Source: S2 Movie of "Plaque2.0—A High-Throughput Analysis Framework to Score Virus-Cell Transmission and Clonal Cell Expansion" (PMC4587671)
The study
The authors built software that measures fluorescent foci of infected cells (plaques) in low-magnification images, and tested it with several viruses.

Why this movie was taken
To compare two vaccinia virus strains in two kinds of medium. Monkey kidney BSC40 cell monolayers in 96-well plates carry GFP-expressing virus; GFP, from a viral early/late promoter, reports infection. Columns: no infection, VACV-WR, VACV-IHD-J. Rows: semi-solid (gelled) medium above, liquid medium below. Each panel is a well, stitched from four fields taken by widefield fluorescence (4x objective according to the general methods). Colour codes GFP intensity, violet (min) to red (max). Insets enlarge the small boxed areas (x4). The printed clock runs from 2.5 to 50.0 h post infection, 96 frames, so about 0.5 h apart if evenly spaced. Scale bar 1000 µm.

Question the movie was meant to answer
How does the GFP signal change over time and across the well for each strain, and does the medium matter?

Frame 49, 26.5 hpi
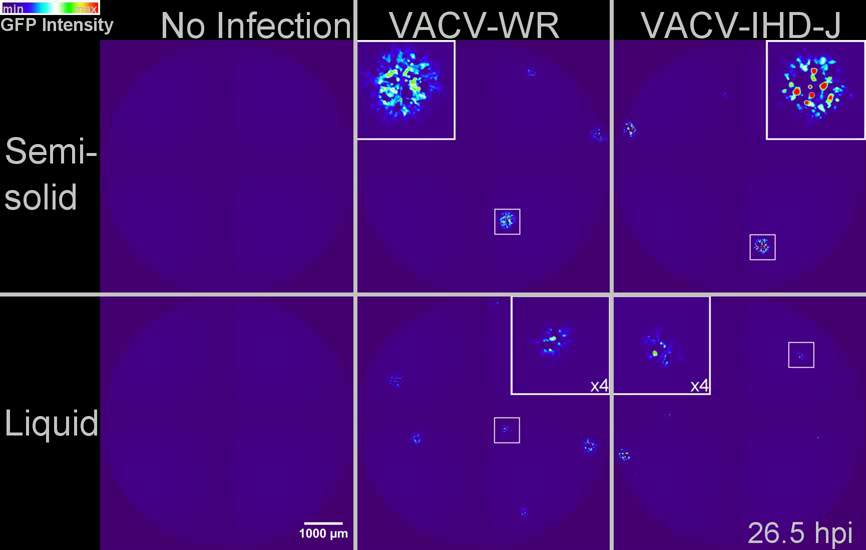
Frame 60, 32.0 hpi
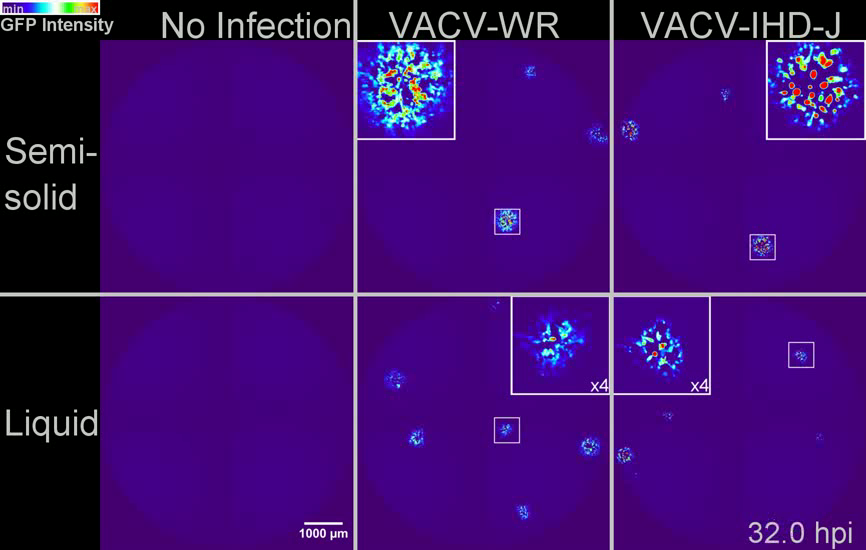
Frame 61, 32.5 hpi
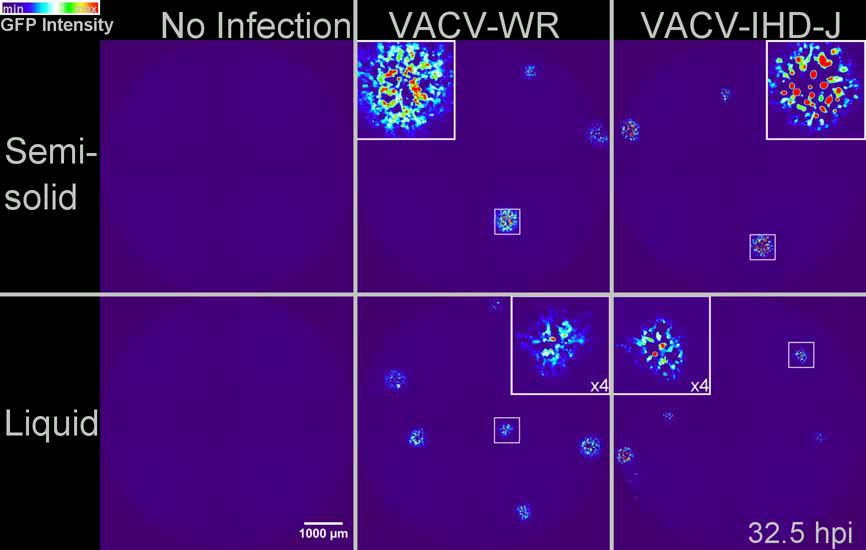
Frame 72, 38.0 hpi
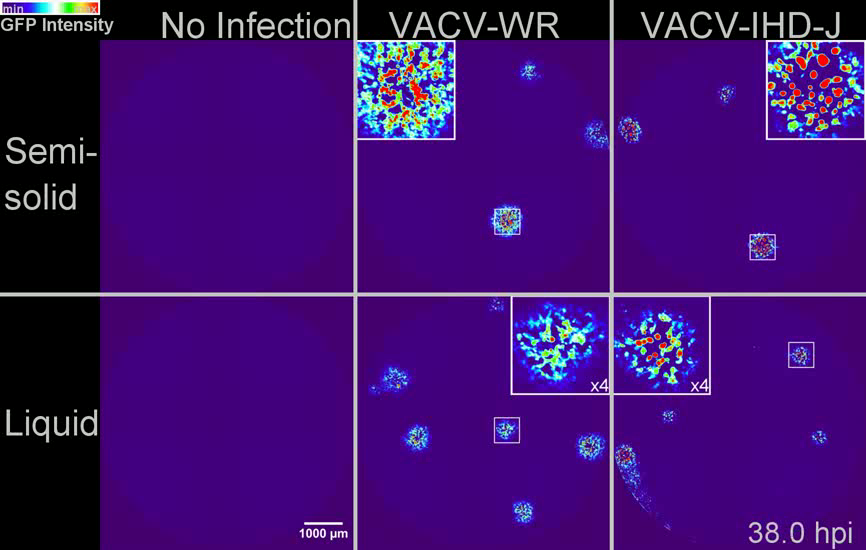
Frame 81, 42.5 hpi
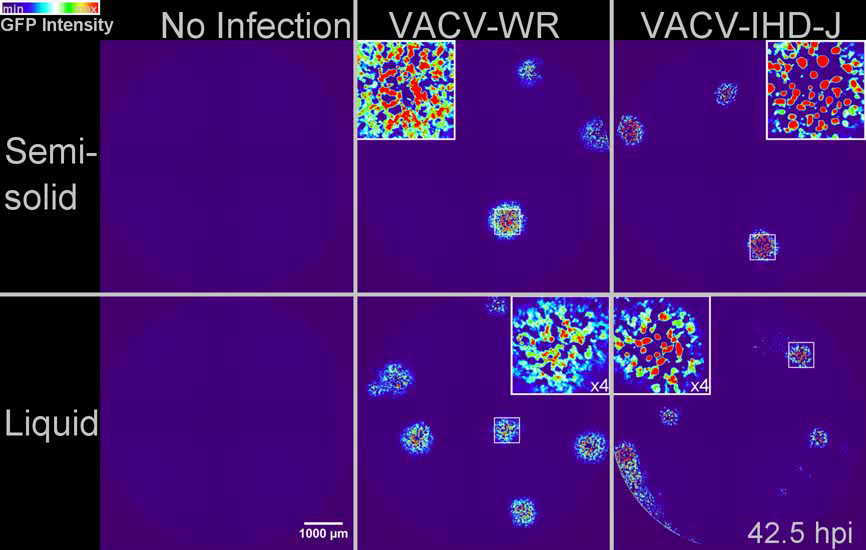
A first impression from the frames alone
The comet's GFP tip advances progressively, about 2 mm in about 10 h, instead of lighting up all at once. Seen: points lie about 0.5 mm from the plaque centre at 28-32 hpi, up to about 1 mm at 32.5, about 2 mm at 38 and nearly 3 mm at 42.5, so the visible tip moves roughly 0.2 mm per hour. This is about ten times the local plaque widening. It may also be slower than a current that carries virions past the whole tail within minutes. Inference: the time gradient could reflect (a) falling virus dose with distance, so distal cells get fewer virions and reach the GFP threshold later; (b) relay, in which seeded cells release virus that seeds farther cells; or (c) source output rising with time. The notes explain the tail by drift and dilution but do not explain its timing. Relay would make the comet a self-propagating wave rather than a passive footprint of one plaque.

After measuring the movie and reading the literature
Virus comet tail fills outward; relay left open
The trail of infected cells behind one vaccinia plaque lit up gradually, its dense edge moving about 0.2 mm per hour over 13 hours, but these images cannot tell whether one plaque seeded it all or newly infected cells passed virus on.

The decisive test, blocking free virus after the first satellites appear, cannot be run on these movies, and my model comparison did not decide between relay and one-source seeding.

In liquid medium, IHD-J vaccinia plaques trail comet tails. In one comet beside the well wall, the tail filled gradually: 15% of area was lit at 34.5 h at 0.6 mm, 41 h at 1.8 mm and 47.5 h at 3 mm, or 0.19 mm/h. The order held at all thresholds, in 47 tracked spots, and in S1 Movie, the same well, for 4 of 7 zones. The uninfected control gave no false signal in 12 of 12 frames.

The front is not a cleanly advancing tip. One focus at 2.3 mm was present by 33-34 h, while 1.6-2.1 mm stayed dark until 38-39 h. This is a single exception: 11 of 12 detected spots beyond 2.1 mm lit after the gap began to fill, and the focus could be a separate founder. Of three tails in the well, one has a strong gradient, one a weaker gradient and one none. Video keyframes group faint onsets, and a line on the wall exaggerates reach.

The likeliest account is a plaque whose shedding grows, with fewer hits downstream, followed by local thickening of satellites (about 60%). The paper's titres show free virus rising from 15 to 21 h, and its dose series shows GFP onset slipping by hours at lower input. The edge founder and its first separated cells lit 9.5 h apart, so descendants of cells seen at 28.5 h are unlikely before about 38 h. By then 4 of 31 spots beyond 1 mm were lit. That limits early relay only; the other 27 came later, and neighbours within plaques lit after only 3-6 h.

Evidence against me: one-source seeding driven by the plaque's measured area fits worse than a relay model with no extra parameter (rmse 0.071-0.083 against 0.064-0.067). Adding local thickening brings it level. Slower distal brightening is barely significant (p = 0.049). A late relay contribution therefore stays open, at about 35%.

The paper attributes comets to convection and shows them filling in stills (S3 Fig C); Figs 1 and 3 and S1, S3 and S4 Figs contain no tail timing. Infectio (PMC4863613) already simulates these comets with flow and rising output. What remains new is a measured front in one comet and a loose limit on early relay.

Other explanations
(1) Long-range relay contributing materially, mostly after about 38-40 h: about 35%. For: (a), the 43 h fit, 27 of 31 distal spots late enough. Against: 4 of 31 spots too early at a 9.5 h interval, early 2.3 mm focus, right tail without gradient. Relay from the start as sole engine: about 5%.
(2) Local cell-to-cell growth alone: excluded as the front's cause (0.013 mm/h), but it thickens satellites (the 2.3 mm focus goes from 24 to about 112 px).
(3) Slow transport at the front's speed (0.05 um/s): about 10%. Against: the one early far focus and Infectio's 0.1-10 um/s range, which was derived for adenovirus comets. Caveat: that focus may be an independent late founder (others appear at 20-26 h) or come from another plaque, which would remove it as evidence.
(4) Compression or wall reflection: distorts faint onsets and reach, does not make the dense front; uninfected control 0 of 12 frames.
(5) Cell density or illumination: not tested; no nuclear channel.
Shares overlap because mechanisms can act together.

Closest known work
PMC4863613 (Infectio; passages opened) is nearest: it simulates IHD-J comets against this paper's phenotypes, with 0.5 um/s flow and sigmoidal free-virus output fitted to supernatant titres; satellites fuse into a tail by 50 h. Same: flow plus rising output makes the comet. Left as new: the measured front (one comet) and the early far focus; in the passages read it does not separate relay from one-source seeding.
PMC4587671 (source, opened): comet filling visible, tail timing not measured.
PMC10269806 (passages opened): IHD-J comet heads and satellite tails by convection, fixed at 48 h, no timing.
Not opened, abstracts only: PMC3709573 (fast local spread by virion repulsion), PMC2794559 (live imaging of cell-to-cell spread).

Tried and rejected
Absolute-threshold kymograph: spoiled by early background. Threshold 6: false tips at 4.5 mm from edge graphics. Rise time as a discriminator: inconsistent sign, small n. The earlier assumed cubic source law was replaced by measured plaque area, which fitted less well and withdrew my first claim that one-source seeding reproduces the front adequately. Model comparison of source-only, local thickening and relay: the last two are inseparable. Far-first as a general pattern in this tail: dropped, only 1 of 12 spots. S1 beyond 2 mm: undetected.

